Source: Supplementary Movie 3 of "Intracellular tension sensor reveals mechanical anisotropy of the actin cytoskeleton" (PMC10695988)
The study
The authors build a FRET tension sensor from the actin-binding domain of filamin A, express it in human U2OS cells, and compare its signal inside the cell with the forces the cell exerts on its substrate.

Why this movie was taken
It is one of the tests in which myosin activity is altered by a drug. One sensor-expressing cell sits on a circular adhesive micropattern on a soft (2.8 kPa) polyacrylamide gel containing fluorescent beads. Left: map of FRET efficiency, colour scale 0 (red) to 0.3 (dark blue); by design, stretching the sensor lowers FRET efficiency. Right: traction stress from bead displacements; colour is magnitude (blue low, yellow high, units not printed), arrows are traction vectors. The clock appears to be hours:minutes, 00:00 to 01:40. Blebbistatin (10 µM), a myosin inhibitor, is added at 00:40; imaging then pauses for 30 min because 488 nm light inactivates the drug. Images are otherwise about 5 min apart. Scale bar 10 µm. The horizontal line across the FRET map is not explained.

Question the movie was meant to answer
Do FRET efficiency and traction change after blebbistatin, and if so, how does each change and where?

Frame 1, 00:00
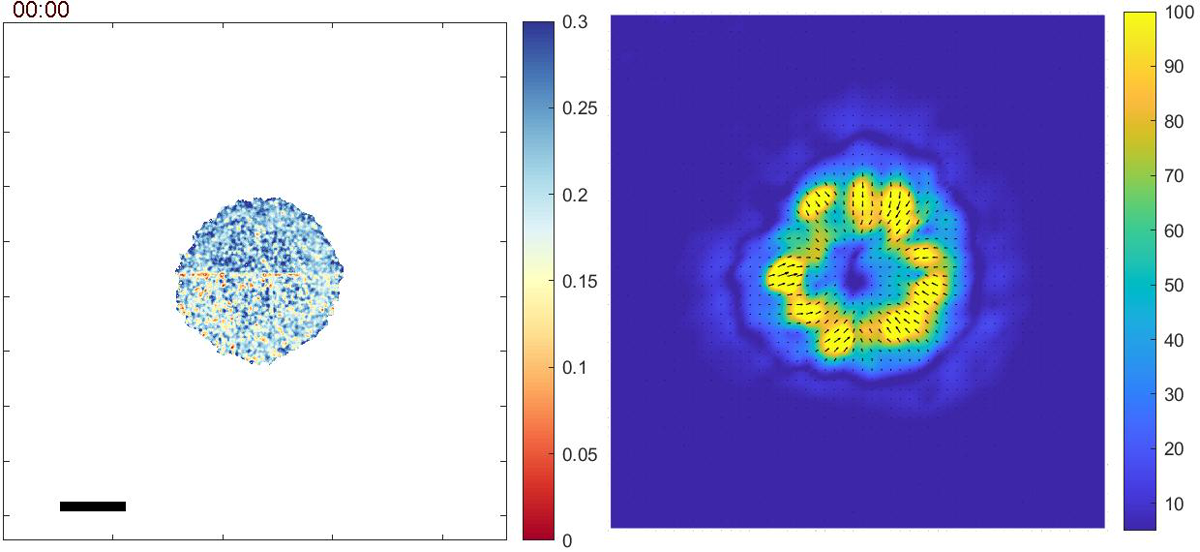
The cell is contracting inward against its substrate, the resting state that blebbistatin will challenge. In adherent cells generally, myosin II filaments slide actin past itself, and bundles and cortex carry that tension to integrin adhesions, which pull on the matrix. Here the round adhesive island holds the U2OS cell to a disc about 25 µm wide, and the soft gel yields enough for bead displacements to report the pull. Traction is concentrated in a broken ring of patches inside the cell's margin, with vectors pointing toward a nearly stress-free centre, as expected if peripheral adhesions balance one another across a contractile network. The patches probably mark adhesion clusters, though adhesions are not labelled, and many reach the top of the scale, so their true peaks are hidden.

The filamin A-based sensor binds actin and should lose FRET when stretched. The cell averages about 0.21, with most values between 0.16 and 0.27, and one half reads about 0.03 lower than the other. That asymmetry does not match the traction ring, and since it follows the unexplained line, it may be partly technical. Pixel noise also limits local reading.

Inhibiting myosin will test whether traction and sensor tension both depend on motor activity, and whether they fall together.

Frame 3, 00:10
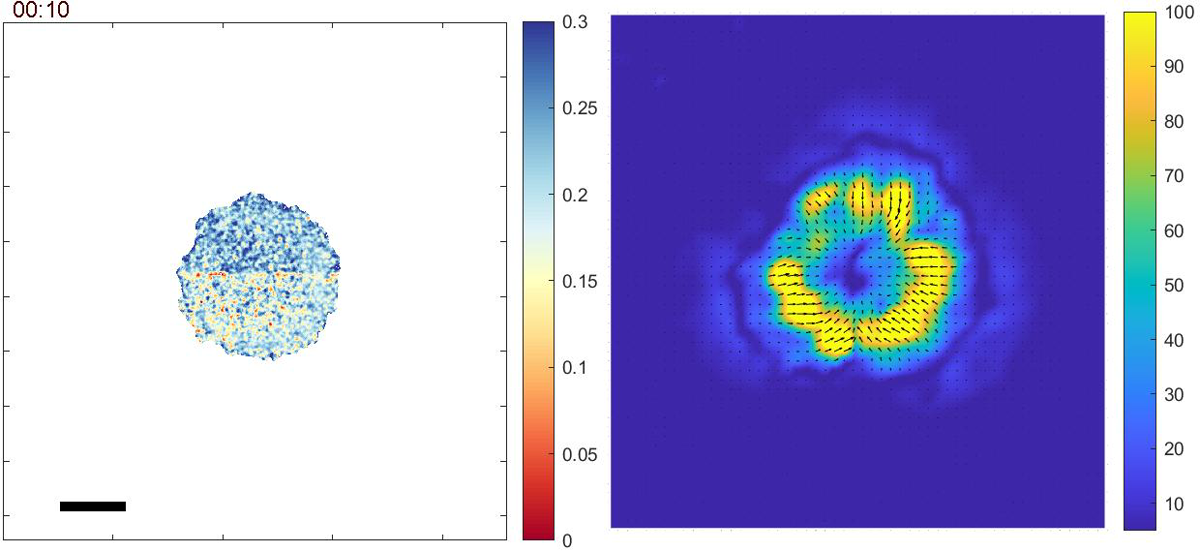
The cell stays strongly contractile without drug but redistributes its load among its anchors. Over ten minutes, separate high-traction patches along the lower right merge into one thick arc reaching up the flank, and those at the lower left join and broaden. The upper patches end slightly smaller, with the upper-left one briefly spreading before it weakens. Vectors still point inward and the centre stays low, so the overall force balance is preserved. Growing or newly loaded adhesions, fed by local myosin activity, probably explain the shift, but neither is labelled. Saturation hides how much peak stress rose.

Sensor FRET falls modestly in the lower half, where traction expanded, and stays high in the upper half. That is the direction expected if actin there is more stretched, but the values step abruptly at the straight line, which no known actin structure explains, so a technical contribution remains likely. Blebbistatin's effect must therefore exceed this baseline drift.

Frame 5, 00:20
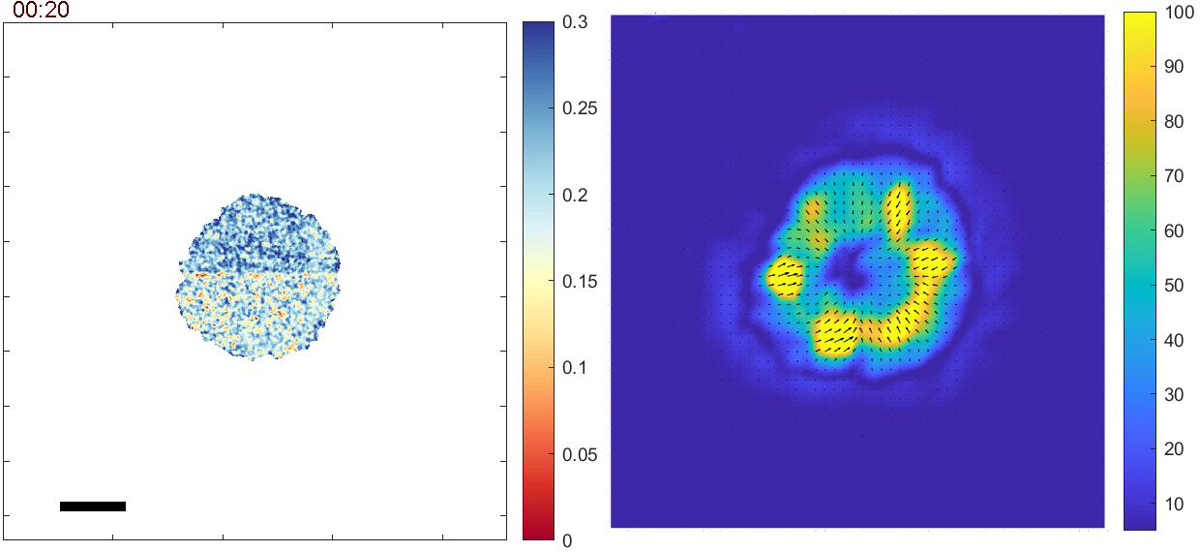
The cell partly relaxes on its own, before any drug, and concentrates its strongest pull on fewer anchors. The lower-right arc thins first; then, in the second five minutes, the top-centre patch drops from saturation to about 60 and the link between the left and lower-left patches is lost. The upper-left patch broadens briefly before fading, while the left, lower-left and upper-right patches stay saturated. Losses on opposing sides fit the force balance: an anchor that stops pulling inward leaves the others less to resist. Local drops in myosin activity, stress-fibre remodelling or adhesion turnover could each explain this, as could stress from repeated illumination; none is labelled.

Sensor FRET returns to its starting average of about 0.21, and the step at the line persists. The upper half rises by only about 0.005, no more than the drift already seen elsewhere, so losing the top-centre traction gives no convincing local sensor response. The earlier gain in traction was transient, and the pre-drug baseline includes sizeable spontaneous declines.

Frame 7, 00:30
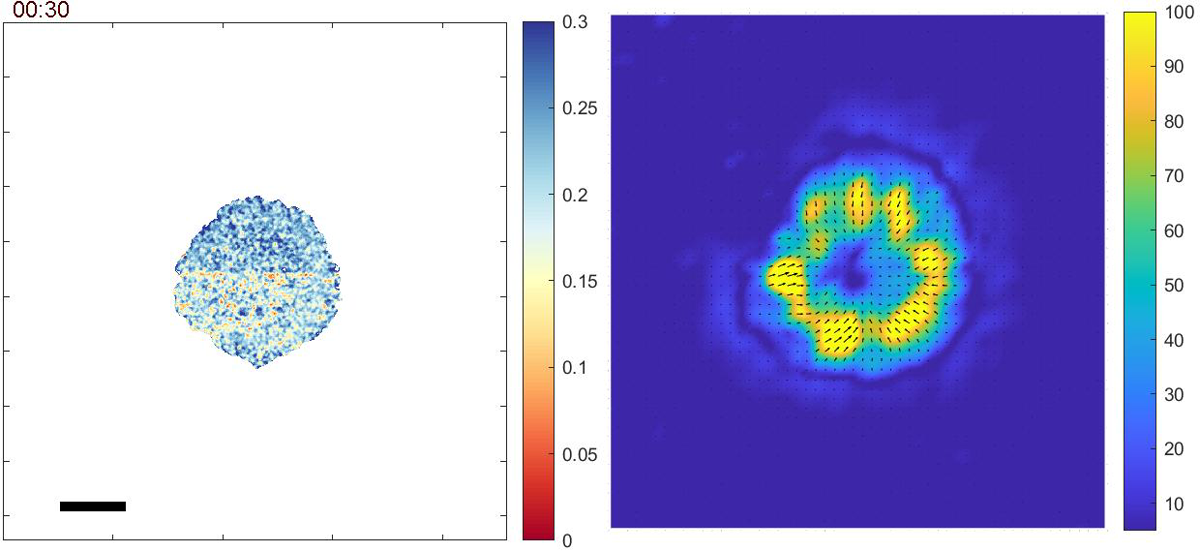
The cell reloads the anchors it had let go, so its earlier relaxation was a reversible fluctuation rather than the start of a decline. The top-centre patch climbs from about 60 to about 90 within five minutes and then to near saturation, and the left patch extends back to rejoin the lower-left one. Meanwhile the right flank and lower-right arc thin, then thicken again, leaving a weaker link at the bottom. Because the top-centre patch returns in the same place with the same inward pull, the cell probably kept an adhesion there and re-tensioned the actin attached to it, though rebuilding a new adhesion would look similar.

Sensor FRET shows no matching fall at the top of the cell, where traction recovered; low values stay concentrated at and just below the line. The lower margin pushes out slightly to a point, without a distinct traction patch at its tip. With drug ten minutes away, contractility is fluctuating but still strong.

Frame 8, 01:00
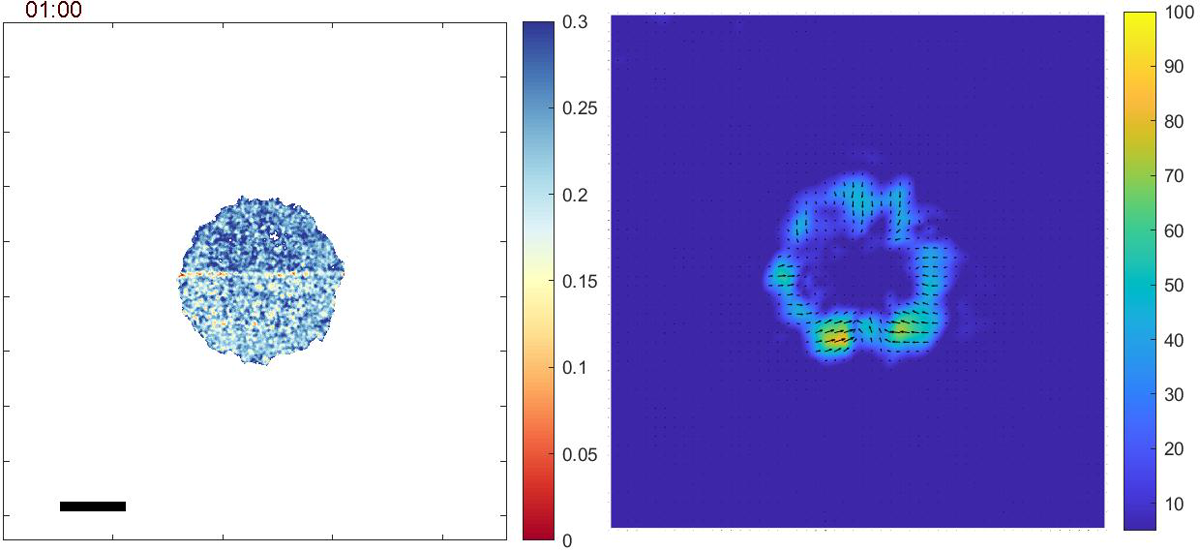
The cell has lost much of its contractile pull across the whole adhesive island, as expected if blebbistatin is holding myosin II in a state that binds actin weakly [PMC6050972]. Displayed traction is down by about 70%, and the true loss is larger because the earlier peaks were saturated. Before drug, anchors rose and fell separately; now all are weak together. Most saturated patches drop to about 35–50, and the two strongest, at the bottom, to about 65–80. Traction persists at largely the same sites, so adhesions and the actin linking them probably survive, carrying residual motor or elastic tension. The bottom pair now pull more directly toward each other than toward the cell centre, perhaps through a remaining peripheral actin bundle.

Sensor FRET rises from about 0.21 to 0.23, by nearly the same amount above and below the line and at edge and centre. That is several times the pre-drug scatter and the direction expected if sensors across the cell are less stretched, though so even a shift could also include an optical offset after the pause. The line and its step persist, supporting a technical origin for them. The cell keeps its spread area, about 500 µm², as its lower point mostly withdraws.

The clock gives 20 minutes of drug, which doesn't quite fit a 30-minute pause, so the speed of relaxation is uncertain.

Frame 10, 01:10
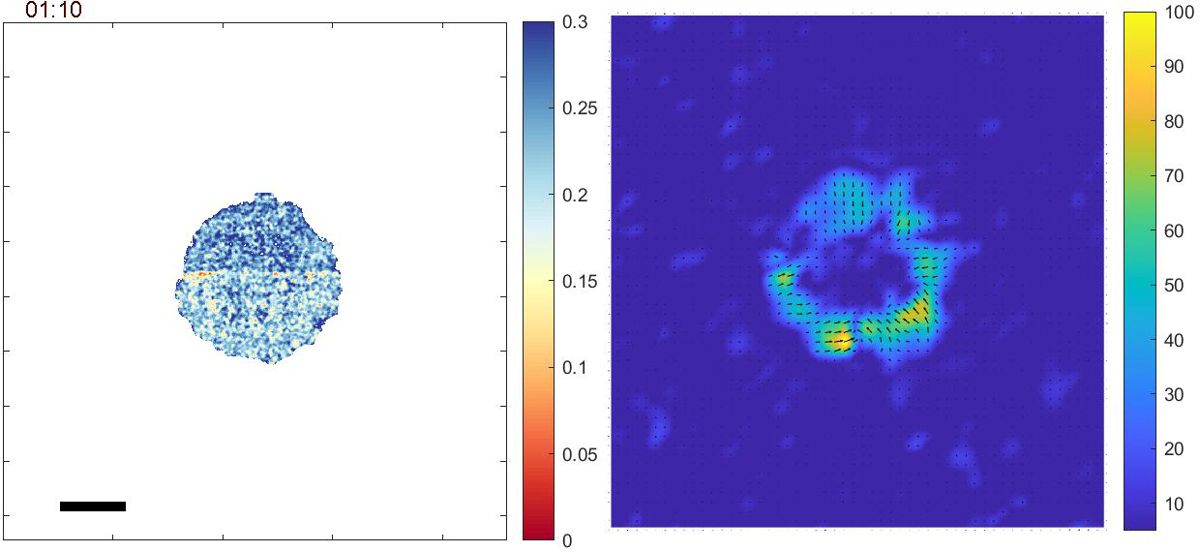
The cell regains part of its pull while still in blebbistatin, chiefly at its lower and right-hand anchors. The bottom-left patch climbs from about 80 towards 95, the lower-right one passes from about 70 to 80 and spreads, and the left patch and right flank strengthen. The top stays near 45 and broadens, apart from the inner end of the upper-right patch, which reaches nearly 60. The lower-right vectors rotate to point diagonally inward, so this anchor now pulls more towards the cell centre than along the bottom edge, perhaps through re-tensioned internal actin.

Some myosin has probably become active again: renewed 488 nm exposure could be inactivating the drug, though spontaneous reloading like that before treatment is also possible. Weak stress now appears outside the cell, so noise has risen and small gains are unreliable, but the bottom anchors were already strengthening before it appeared.

Sensor FRET drifts slightly lower, with more mid-range values in both halves, consistent with modest restretching but close to baseline drift. The upper-right margin flattens and indents slightly, with no matching local FRET change.

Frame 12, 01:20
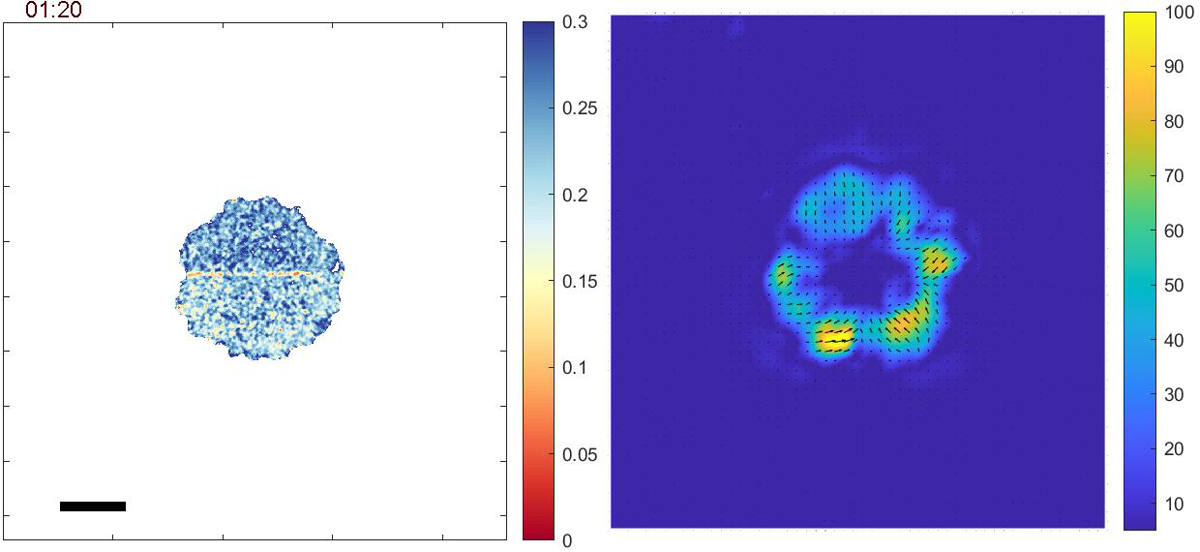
The cell keeps rebuilding tension in blebbistatin, but only at some anchors, so its pull now rests on three strong sites. The bottom-left patch spreads from a small peak to a broad area near saturation, growing through both five-minute steps, and the right flank climbs steadily from about 55 to 70 and then 80. The lower-right patch holds near 80, while the top stays around 40–50 apart from a brief rise to nearly 60 at the upper left. The right-flank vectors tilt toward the bottom-left anchor, which suggests that opposing anchors are tightening against each other, perhaps through shared actin bundles. The stray stress outside the cell has gone while the gains remain, so the recovery is real rather than noise. Light-inactivated drug remains a plausible cause, though it doesn't by itself explain why the top lags.

The margin becomes more scalloped and reaches out slightly at the right flank, possibly pinned there by the reloaded anchor.

Sensor FRET barely changes, with no clear fall at the reloaded sites, so traction is recovering without a matching local sensor response.

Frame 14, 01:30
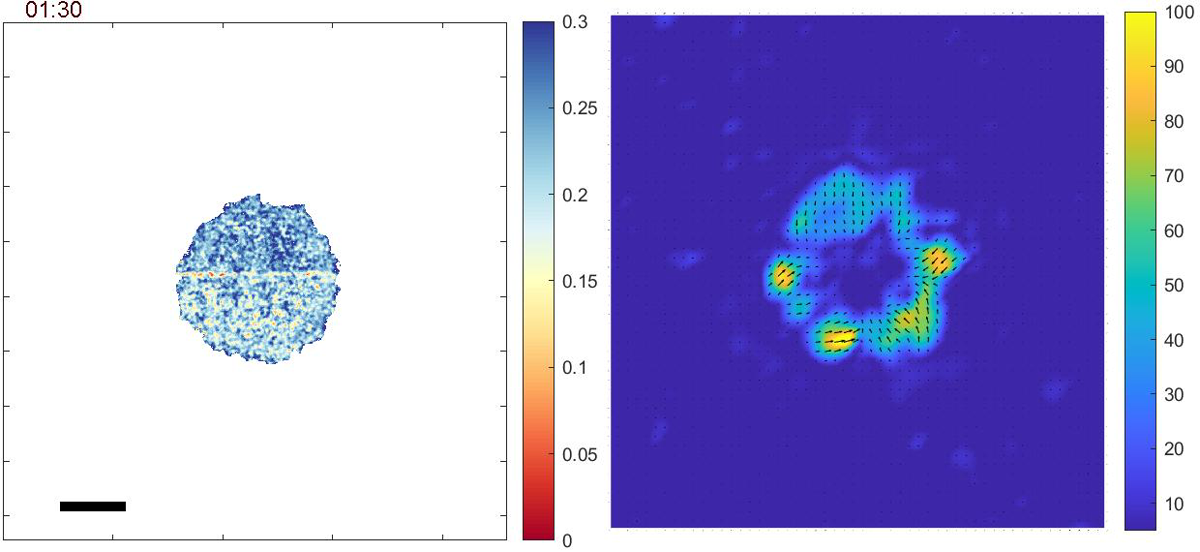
The cell is now redistributing its pull among anchors rather than strengthening everywhere, so partial contractility persists in blebbistatin. The left anchor climbs steadily from about 65-70 to nearly 90, and the right flank gains slightly and then holds near 85. Meanwhile the lower-right anchor eases and spreads up the flank, and the bottom-left one loses its broad saturated area, with only its inner end re-intensifying. The left and right vectors point roughly toward each other, so these anchors may now balance across the cell through the actin network, though no connecting bundle is labelled. A brief upper-left rise to about 65 mostly fades, and the top stays near 40-50. Uneven myosin recovery or adhesion remodelling could explain this. Weak stress outside the cell has returned, but the left gain far exceeds it.

Sensor FRET dips slightly, mainly below the line and at the upper left. The dip alone is within baseline drift, but it continues a slow fall since 01:05 that has undone about two fifths of the post-drug rise. Modest restretching could cause this, as could imaging drift, and the fall doesn't single out the strengthened anchors. The scalloped margin smooths while the right flank stays loaded, weakening the idea that this anchor pinned its outward point.

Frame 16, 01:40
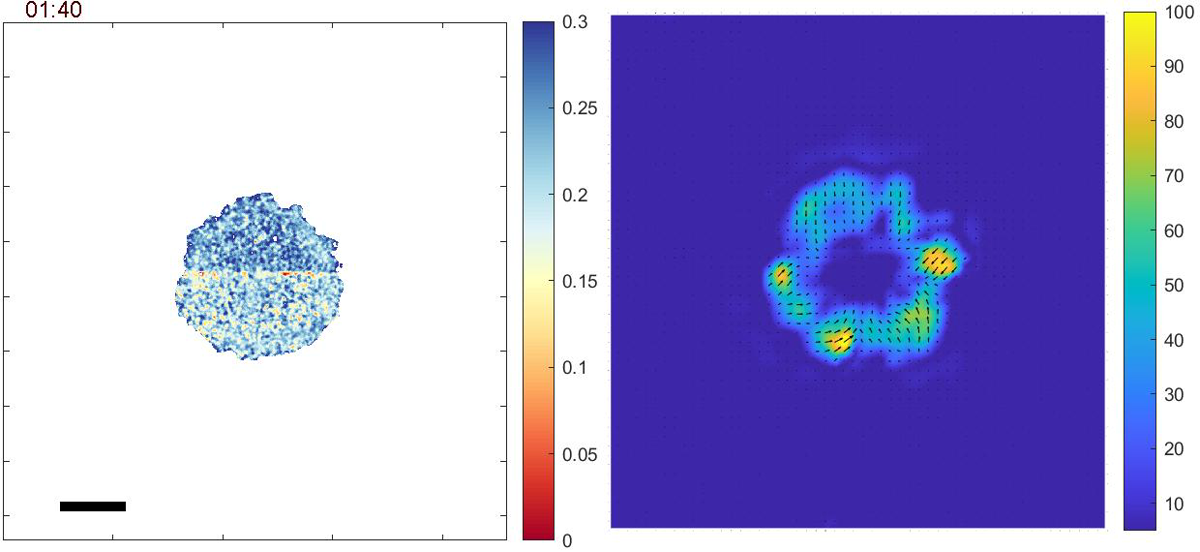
The cell redistributes its remaining tension and ends the movie only partly contractile, with no sign of a uniform return to its pre-drug state. The lower-right anchor holds near 80 and then eases to about 70, and the left anchor shrinks, while the right flank stays near 85-90 and broadens slightly. The bottom-left anchor stays near saturation but becomes more compact, and its vectors rotate from along the edge to diagonally inward. It now pulls nearly opposite to the right flank, making these two a better-matched pair than the left and right anchors I suggested earlier. Actin spanning the cell could couple them, though none is labelled. The top remains near 40-50.

Sensor FRET slips slightly further in both halves, to about 0.22 overall, and the suspect step at the line remains.

Overall, blebbistatin treatment is followed by a traction drop of about 70%, with uneven recovery to roughly 45% of the pre-drug level. FRET rises by about 0.02, several times its pre-drug scatter, and has lost about half that gain by the end. At the whole-cell scale the two readouts move oppositely, as a shared dependence on myosin predicts, but they do not match anchor by anchor, and one cell cannot exclude imaging drift.

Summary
Myosin II tightens actin, and adhesions pass that pull to the gel. In this cell a ring of peripheral anchors, probably adhesion clusters, pulled inward around a low-stress centre. Before drug (00:00-00:30) the cell stayed strongly contractile but shifted load between anchors: the top-centre site relaxed by 00:20 and reloaded in place by 00:30. At 01:00, after blebbistatin, displayed traction was down about 70% and all anchors had weakened, most to about 35-50, with only the two bottom sites stronger. The cell kept its spread area (about 500 µm²), and residual traction stayed at largely the same sites. From 01:10 the bottom-left, lower-right, right-flank and left anchors regained tension unevenly, while most of the top stayed near 40-50; the total levelled off from 01:20 at roughly 45% of the pre-drug level. By 01:40 the bottom-left and right-flank sites dominated, pulling roughly toward each other. The filamin A-based sensor's FRET rose from about 0.21 to 0.23 by 01:00, similarly in both halves, then lost about half that gain by 01:40. Light-inactivated drug could explain the partial recovery, since blebbistatin degrades quickly in blue light [PMC4886532]; spontaneous reloading is an alternative.

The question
Largely answered for this cell. Traction falls around the whole ring: compare 00:00 or 00:20 with 01:00. Saturation before drug means the true drop is larger than displayed. It then recovers at selected anchors (01:20, 01:40) without returning to its earlier pattern. FRET efficiency rises by about 0.023 by 01:00, against a pre-drug range of about 0.005, the direction expected if the sensor is less stretched. The rise is spread across the cell, on both sides of the suspicious line, and does not map onto individual anchors. The slow FRET fall as traction recovers fits restretching but is less secure: in the authors' untreated companion cell, FRET also fell by about 0.01 over 35 minutes and then jumped briefly by 0.013. Calyculin, which activates myosin, gave the opposite response in another companion cell, with FRET falling as traction rose. One treated cell, no vehicle control and the imaging gap leave cause and timing uncertain.

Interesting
1. The top-centre anchor lost and regained traction at one place before drug. The cell may keep an adhesion and re-tension its actin. The event is clear, the mechanism a guess. Imaging paxillin and myosin light chain alongside traction would separate re-tensioning from adhesion rebuilding.

2. Recovery in blebbistatin favoured lower and flank anchors over the top, and the bottom-left vectors turned toward the right flank by 01:40. Actin spanning the cell may couple these sites. I am confident of the unevenness, less so of coupling. Laser-cutting a labelled bundle should drop traction at both ends; a light-stable inhibitor such as para-nitroblebbistatin would test whether recovery needs photo-inactivation.

3. The cell stayed spread after losing much traction, but its margin indented at the upper right by 01:10 and stayed so to 01:40, with extra scalloping at 01:20. Weaker contractility might leave protrusion less evenly restrained. Confidence is low, because masking could alter the outline. A membrane marker and vehicle-treated cells would check this.

